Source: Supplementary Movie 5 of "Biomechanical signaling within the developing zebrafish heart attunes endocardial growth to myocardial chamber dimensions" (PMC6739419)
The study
The authors ask how growth of the endocardium (the heart's inner endothelial lining) is coordinated with that of the myocardium (the muscle layer). They use a UV laser to cut single cell junctions in the endocardium of living embryos and use the movement after the cut to estimate junctional tension.

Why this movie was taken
It is the Wnt8a-overexpression example, to be compared with a wild-type cut. The embryo is Tg(hsp70l:wnt8a-GFP); Tg(act2:myl12.1-EGFP), label "hs:Wnt8a", heat-shocked at 24 hpf and filmed at 40 hpf with the heartbeat paused by tricaine. Wnt8a overexpression was already known to enlarge the atrial myocardium. Myl12.1-EGFP marks non-muscle myosin II; the grey scale appears inverted (signal dark). Single panel, single section plane; labels mark myocardium (red) and endocardium (green), and yellow arrows are the authors' annotations. The target is a short atrial endocardial junction perpendicular to blood flow, near the inflow tract; cuts are 4 µm long. Methods give 0.2 s intervals for 15.6 s; this file has more frames than that implies, so its timing per frame is uncertain. No clock or scale bar is visible in the first and last frames.

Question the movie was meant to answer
How does the myosin signal along an endocardial junction behave after a laser cut in a Wnt8a-overexpressing heart?

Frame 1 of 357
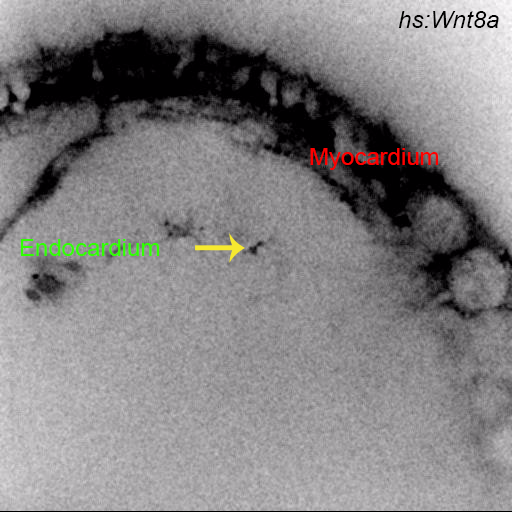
The embryonic atrium is a tube within a tube: contractile myocardium surrounds a thin endocardial sheet, with extracellular matrix, the cardiac jelly, normally between them. Endocardial cells are held together by cadherin junctions. In other epithelia and endothelia, non-muscle myosin II pulls on the actin associated with such junctions, so a junction carries tension set by its own contractility and by stretch from its surroundings. Wnt8a overexpression enlarges the atrial myocardium, and the question is whether the endocardium lining that larger chamber is pulled tighter. Cutting a junction breaks its mechanical continuity; the faster its ends spring apart at first, the higher the tension it bore, provided viscous drag is similar.

Here the myocardium forms a thick arc rich in Myl12.1-EGFP, while the endocardium shows only sparse patches inside it, probably because this single plane grazes a thin, curved sheet. The arrowed target is a short, beaded myosin streak, heavier at one end, still continuous and with no visible gap, so I read it as an uncut junction at rest. Its neighbouring cell outlines cannot be traced, and Wnt8a-GFP may add some signal. Signal strength alone does not measure tension; the recoil has to reveal that.

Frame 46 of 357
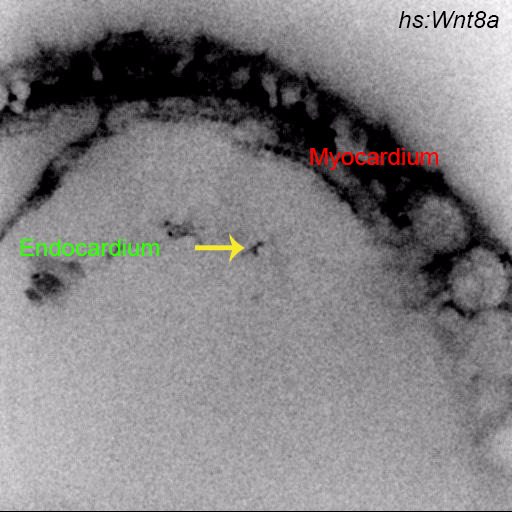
The junction is still intact and holding its length, so the endocardium appears to be in mechanical balance: whatever pull the junction exerts is matched by its neighbours. The Myl12.1-EGFP streak stays continuous, no gap opens, and its two denser knobs keep the same spacing. Its heavier end carries a short branch that has been there since the first frames, which might mean that junctions from three cells meet there, though a single section cannot confirm it.

The myocardial wall and the other endocardial myosin patches also keep their places, as expected with tricaine silencing the heartbeat. That stillness gives a useful baseline, because neither contraction nor bulk drift is displacing the tissue appreciably, so a sudden separation of the junction's ends later could more safely be read as recoil. A steady junction can be tense or slack, so its tension remains unknown.

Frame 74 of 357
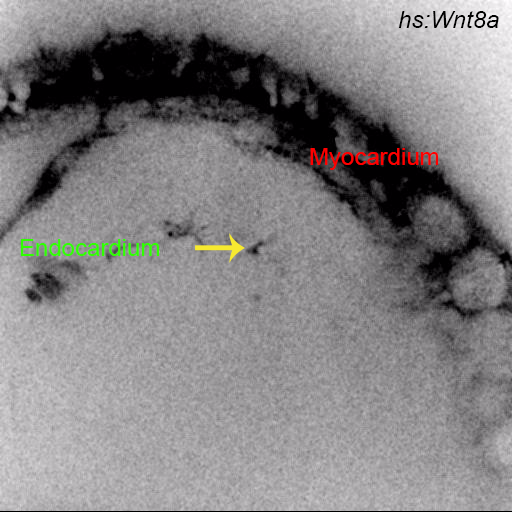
The endocardium is still holding its balance, with no sign that the target junction has been cut. The Myl12.1-EGFP streak remains one continuous piece, its heavier end stays in place and at almost the same strength, and the two ends have not sprung apart. The short branch at the heavier end persists, which fits several cell borders meeting there, although the cell outlines are still too faint to confirm it.

Two slow changes in strength occur without movement: the outer knob of the streak fades by roughly a fifth, while a faint myosin spot some distance beyond the heavier end becomes a little stronger. Bleaching would weaken everything and recruitment would not normally thin the neighbouring knob, so this thin sheet is probably settling slightly in depth, bringing one cell border into the section as another leaves it. The myocardial wall keeps its shape, so the chamber is not visibly pulling on the endocardium, and junctional tension remains untested.

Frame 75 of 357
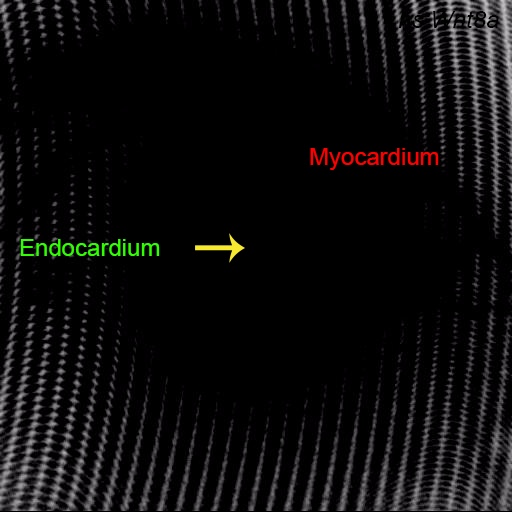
The UV laser is probably firing on the endocardial junction at this moment, which would make this the cut itself. In the previous frame the Myl12.1-EGFP streak was still continuous. Now myocardium and endocardium vanish together, and no tissue could lose its myosin everywhere at once. On this inverted scale, a detector flooded with light turns dark, so the blackout says nothing about myosin.

In other tissues, a focused UV pulse breaks the actomyosin cable along a junction, and often the adhesions and membrane close to it, within a fraction of a second. If that is happening here, the junction stops carrying load and neighbouring cells can start pulling its ends apart, slowed by viscous drag. None of this can be seen yet, and any recoil during the flash is hidden. The streak in the previous frame is therefore the last intact reference for judging whether a gap opens and its ends separate.

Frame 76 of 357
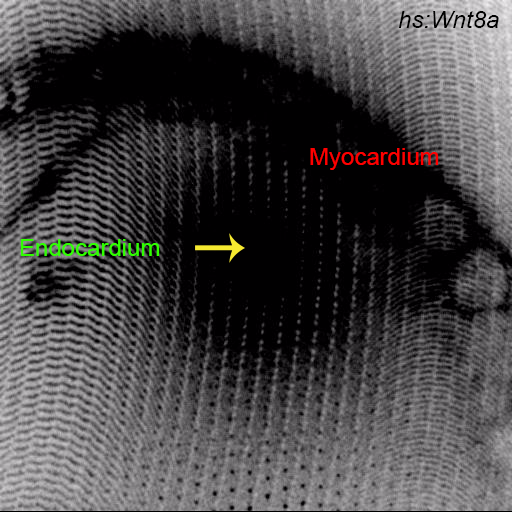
The endocardium is probably still under the laser, or only just released from it, so the junction may already have lost its load-bearing actomyosin while its response stays hidden. The flash has faded toward the edges but remains darkest just ahead of the arrow, over the target, which strengthens the reading that the pulse was aimed at this junction. That dark centre is laser light, not myosin gathering at a wound.

Around it, the Myl12.1-EGFP-rich myocardial arc and an endocardial patch away from the target have returned in roughly their former places. The chamber wall therefore shows no gross collapse or contraction, and any mechanical effect is probably local, although small displacements would be lost in the striped glare.

Neither a gap nor the junction's ends can be seen. In a viscously damped tissue, recoil is fastest immediately after severing, so movement missed here could make the initial recoil, and the tension inferred from it, look too low.

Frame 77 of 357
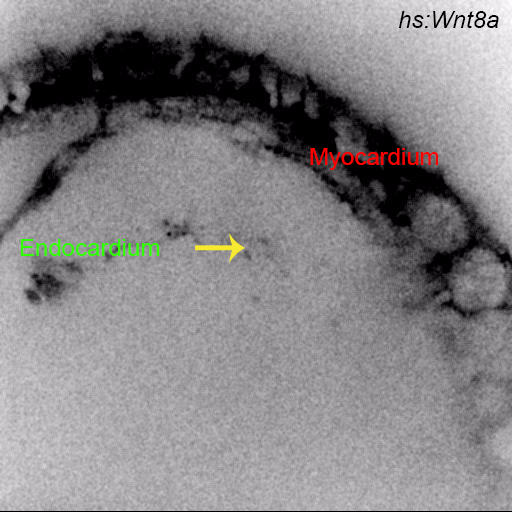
The endocardial junction has been severed and has already sprung open: with the laser light gone, the continuous Myl12.1-EGFP streak is reduced to two faint fragments, one beside the arrow tip and one on the far side, with almost no signal between them. The fragments lie about two and a half times as far apart as the streak's two knobs did, in places that held little myosin just before the flash, so their positions point to displaced material.

Bleaching alone would leave a pale stretch in an unmoved junction, so it can explain some of the lost signal but not the new positions. The neighbouring endocardial patch keeps its myosin but has also stepped slightly away from the cut, by roughly a tenth of the gap's opening, as expected if the junction had been pulling on that neighbour. The distant myosin spot on the other side and the myocardial arc stay put, so neither a gross shift of the section nor contraction of the chamber wall caused this.

The junction was therefore probably under tension, although its size cannot be read because this first jump took place behind the flash.

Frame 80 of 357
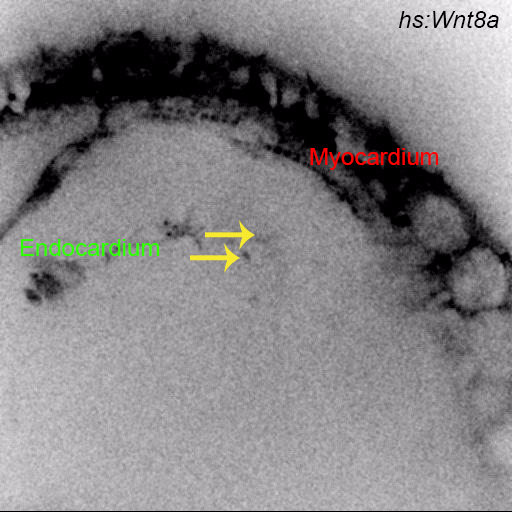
The severed endocardial junction now appears as two separate ends, which the authors mark with an arrow each, and the gap between them persists. The Myl12.1-EGFP fragments have moved only about 5% farther apart since the light cleared, close to what single frames can resolve. Far more of the opening so far, from the intact spacing to more than double it, had taken place behind the flash, which is where a viscously damped recoil would be fastest.

So small a further movement over three frames does not mean low tension or an uncut, bleached junction; it is simply too short a time to follow the slower part of the release. The fragments flicker in strength from frame to frame without a trend, so their myosin cannot yet be said to concentrate. The neighbouring endocardial patch stays in its slightly displaced position and the myocardial arc holds its shape, so the chamber wall is not driving these changes.

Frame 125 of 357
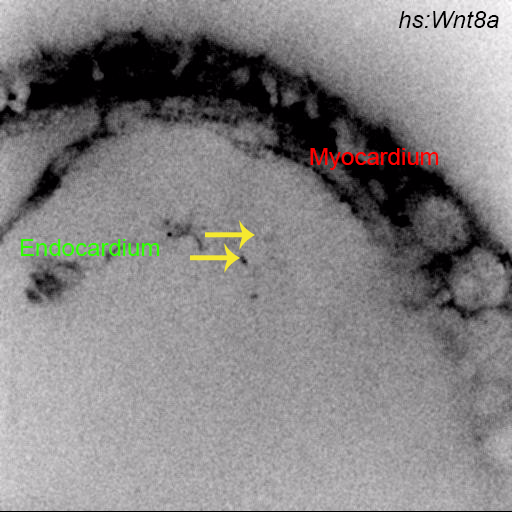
The cut endocardial junction is recoiling: its two ends part steadily, quickly at first and then more slowly, until the gap is about one and a half times as wide as it was at frame 80. Half of this widening is over within roughly fifteen frames. That decelerating course is what released tension pulling against viscous drag should give, and bleaching of an intact junction would not. The lower Myl12.1-EGFP stump moves away from the gap while the neighbouring endocardial patch hardly shifts, so this is local retraction; the upper end appears to move the opposite way, but it fades to a faint smudge and its position becomes less certain.

The lower stump becomes darker and more compact. Its actomyosin may be shortening, or new myosin may be arriving, but the curved border beside the neighbouring patch and the spot beyond the stump strengthen too, so a small depth change probably contributes. That spot stays in place through most of the retraction and only near the end begins to creep toward the stump. The myocardial wall keeps its shape, and no myosin ring forms around the gap.

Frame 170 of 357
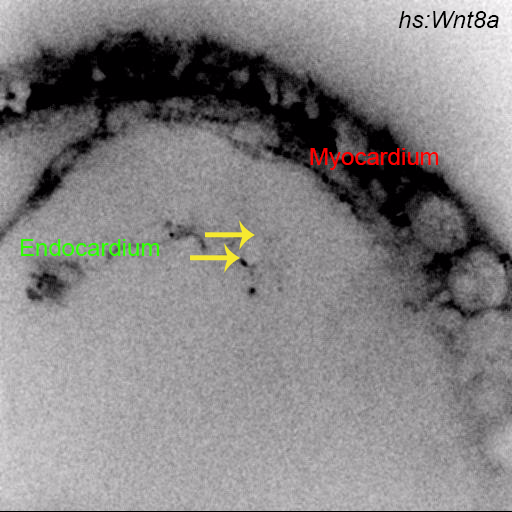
The cut endocardial junction remains open and its recoil has nearly run out, while a second, slower movement begins: the myosin spot beyond the lower stump travels toward it. The lower Myl12.1-EGFP stump creeps only slightly farther from the gap and the upper end fades almost completely, so the gap's width can no longer be followed.

The spot roughly doubles in density as it approaches, and a faint forked signal now lies between it and the stump. If they belong to one cell border, that border may be shortening by myosin contraction, or slackening after losing its opposing pull. Equally, a sloping border could be moving through the section: the place where it crosses would shift and darken without any contraction, and other faint spots emerging nearby favour some depth change. The neighbouring endocardial patch also starts to edge toward the cut, by about as much as the stump moves, so the change reaches beyond the stump. The myocardial arc stays still, which leaves the movement within the endocardium.

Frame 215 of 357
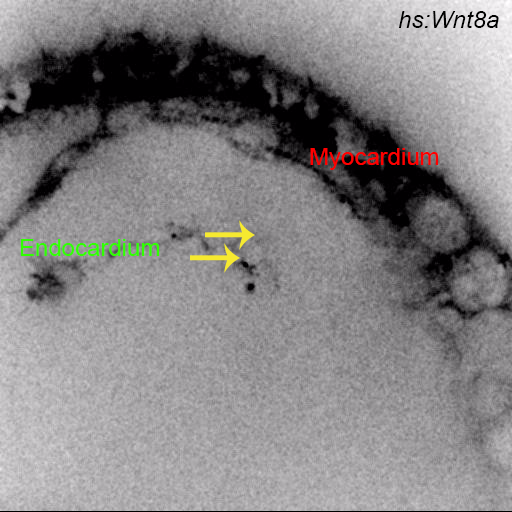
The endocardium around the cut is now drawing in toward the lower stump from several sides. The Myl12.1-EGFP spot beyond the stump creeps closer and becomes larger, the small spots on the far flank move toward it, and the neighbouring patch with its curved border edges toward it from the other flank. Because these landmarks move in different directions, sideways drift of the whole sheet cannot explain them.

A small branched patch of signal has strengthened on the stump's far side, partly filling the space between stump and spot; the branching may mark where several cells meet. Contraction of cortex or borders that meet at the stump would draw its surroundings in like this. A curved sheet sliding in depth through the section could also make its outlines converge, and the neighbouring patch does lose signal overall while its curved border stays about as strong, so some depth change is likely.

The myocardial arc holds its place. No myosin bridges the gap again, and this slow motion says little about the junction's original tension.

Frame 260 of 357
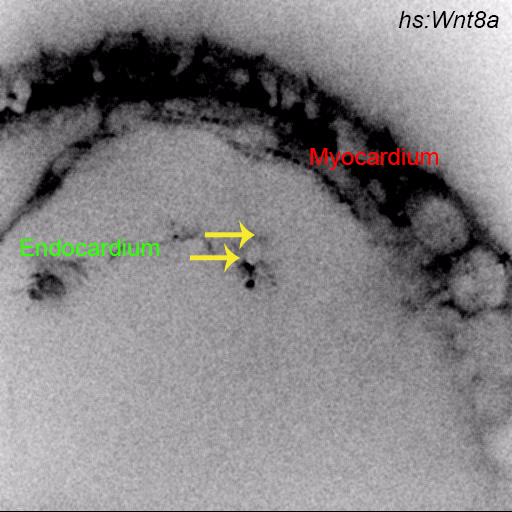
The cell border beyond the lower stump keeps drawing together, and its myosin is now almost one mass. The stump and its branched patch have thickened into a Myl12.1-EGFP wedge, and a narrow neck nearly joins it to the spot beyond. The spot moves toward the gap while the stump and the neighbouring endocardial patch edge the other way, and the small spots on the far flank close in as well, so the convergence continues from several sides. The total myosin signal around the stump rises by about a third, which needs more myosin in this section, by recruitment, by flow along the cortex, or by tilting of a border into the plane; compaction of what was already visible is not enough.

Faint myosin has reappeared near the upper arrow, closer to the stump than where the upper end faded. It may be the same end back in focus and drawn inward, or a different piece of border. Other faint lines emerge beside the stump, again favouring some depth change. The gap between the ends remains free of a myosin bridge, giving no sign of repair, while the myocardial arc holds its shape. This gradual change reflects later remodelling rather than initial recoil.

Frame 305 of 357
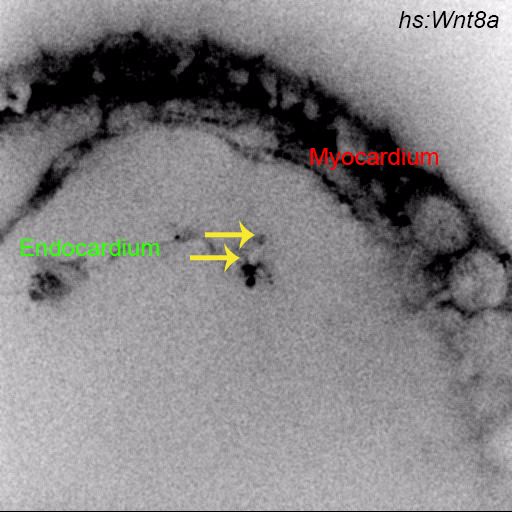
The border beyond the lower stump has nearly finished drawing together: its myosin spot has continued toward the gap and fused with the stump into one dense Myl12.1-EGFP mass, with a broad neck where a narrow one had been. The movement is gradual and slower than before, and the small spots beside the stump also edge inward. Convergence from more than one side fits cortex contracting toward the stump, with existing myosin becoming concentrated or more being recruited. A domed sheet sinking through the section would also make its outlines converge, so contraction is probable rather than shown.

The upper end is clearer, and a short myosin arm now reaches from the stump beside the gap. This might be cortex along the wound edge, but it closes no ring and nothing bridges the gap. The neighbouring patch continues to move toward the cut and loses about a quarter of its signal while the mass by the cut gains, which again suggests a depth shift, or myosin moving through the cortex. The myocardial arc holds. This remains late remodelling, not a tension readout.

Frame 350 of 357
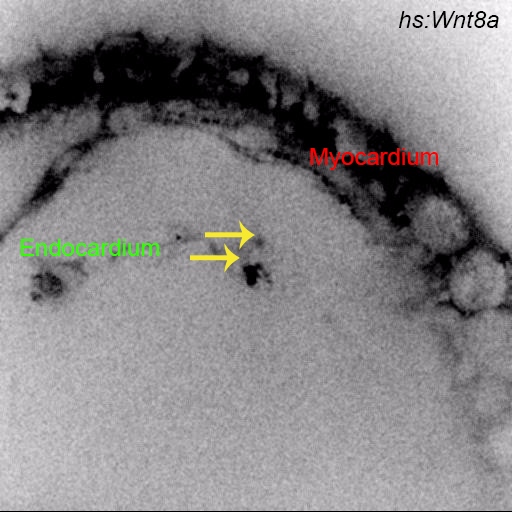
The border beyond the lower stump has all but finished shortening, and its Myl12.1-EGFP now sits in one compact block. The spot that formed its far end has hardly moved over this interval, while one flank of the remaining waist fills in gradually. Slowing is what contractile cortex would do as it runs out of length or meets resistance from its neighbours, though the end of a tilt could look similar.

The stump's side arm now nearly joins the small spots beside it, probably tracing an adjoining cell border. The upper end is slightly denser and a little nearer the gap, too small a change to call closure. No myosin cable spans the gap or rings it, and the myocardial arc holds.

Overall, the junction lost its myosin locally and its ends sprang apart behind the flash, parted further at a falling speed, and then myosin gathered on one side. How much Wnt8a raised tension cannot be judged from this cut alone; it needs initial recoil speeds compared with wild type over many cuts.

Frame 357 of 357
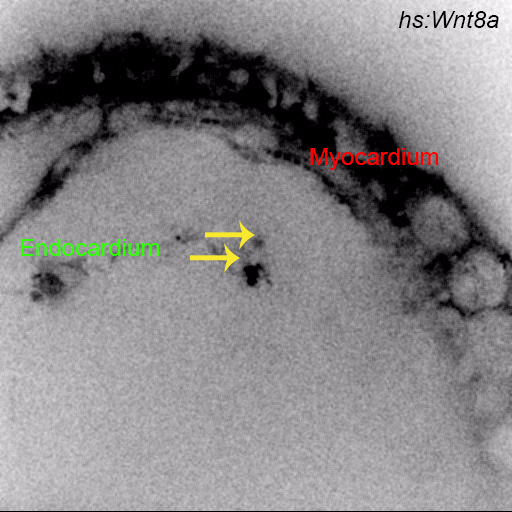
The endocardium next to the cut has reached a near-steady state, with no change larger than the flicker between neighbouring frames. The Myl12.1-EGFP block stays in place and keeps its length; a shallow notch at its side comes and goes within the noise, so the stump is not splitting again. The border has therefore stopped shortening measurably, perhaps because its contractile cortex is now balanced by its neighbours' resistance, or because the sheet has stopped tilting.

The upper end also holds its position, giving no support to a closing gap. The myocardial arc is steady, and the mottling around its rounded cells comes and goes without direction.

No myosin bridge or ring has formed by the end. In wounded Xenopus embryos an actin cable encircles the wound at 10 minutes [PMC3820245]. At the stated 0.2 s per exposure, these 357 exposures would cover only about 70 s, so a missing cable here does not mean that Wnt8a-overexpressing endocardium fails to repair.

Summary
Endocardial cells line the atrium as a thin sheet whose junctions carry actomyosin tension, and cutting one lets neighbouring cells pull its ends apart against viscous drag. Times are frame numbers, because seconds per frame are uncertain; at the stated 0.2 s per exposure the file would last about 70 s. In frames 1-74 the target junction is a short, continuous Myl12.1-EGFP streak that holds its length, so the sheet is near mechanical balance. The laser flash hides the tissue in frame 75 and most of it in 76. By frame 77 two faint fragments lie about two and a half times as far apart as the streak's two knobs did, in places that held little myosin before, and the neighbouring endocardial patch has stepped slightly away from the cut. The ends then part further while slowing down, with a time constant of about 20 frames, until the gap is about one and a half times its first visible width by frames 117-136. From about frame 110 a myosin spot beyond the lower stump, the neighbouring patch and small spots on the far flank draw toward the stump; the spot nearly joins it by frame 260 and fuses with it by frame 305. The upper end fades, then faint signal returns nearby. Change slows by frame 350, and no myosin spans the gap by frame 357. The myocardial arc holds still, so the response lies within the endocardium. Contraction or slackening of a border could explain the late gathering, as could the sheet moving through the section.

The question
The movie answers this for the myosin's behaviour. Junctional Myl12.1-EGFP is continuous before the flash (frames 1-74), is lost locally just after it (frame 77), and appears as two displaced ends that keep separating at a falling speed (frames 77 to about 136), as expected of a tense junction that has been cut; bleaching alone would not move the ends or the neighbouring patch. Later, myosin gathers into a dense block on the lower side while the upper end stays faint, and the gap never regains a myosin bridge. The fastest part of the recoil is hidden in frames 75-76. The authors report faster recoil than in wild type, and their review describes higher endocardial junctional forces in hearts enlarged by Wnt8a [PMC8375320]. In these two example movies, the Wnt8a gap is the wider one when the light clears (about 22 against 15 image units), but the later, visible widening is at least as large and fast in the wild-type example. Any difference would therefore have to lie in the hidden first jump, and one pair of movies without a scale bar or clock cannot establish it.

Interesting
1. Myosin builds up on only one side of the cut. The wild-type cut also ends with dense myosin gathered on one side, so this need not be caused by Wnt8a. The favoured side may hold a more contractile cell, or a vertex where several borders meet. The asymmetry is clear, but its cause is uncertain because focus shifts. Repeated cuts imaged as fast z-stacks, with a membrane marker as a depth control, would test this.

2. The late movement converges on the stump from several directions, after the recoil has mostly run out. Sideways drift cannot do this, so cortex or borders may be contracting there, perhaps through wound-triggered calcium and Rho activity; in early Xenopus embryos, wounds near junctions form a contractile structure that pulls junction and wound together [PMC10918254]. I am confident of the convergence and unsure of contraction. A calcium reporter, and cuts with or without a myosin or Rho-kinase inhibitor, would separate contraction from tilting.

3. Large, rounded, myosin-outlined cells sit along one flank of the myocardium from the first frame and do not react to the cut. A similar rounded profile sits beside the myocardium in the wild-type movie, so they are probably not a Wnt8a effect. They could be bulging cardiomyocytes, cells sectioned obliquely, or non-cardiac cells lying against the heart. I have low confidence in their identity; a cardiomyocyte membrane marker in three dimensions would settle it.

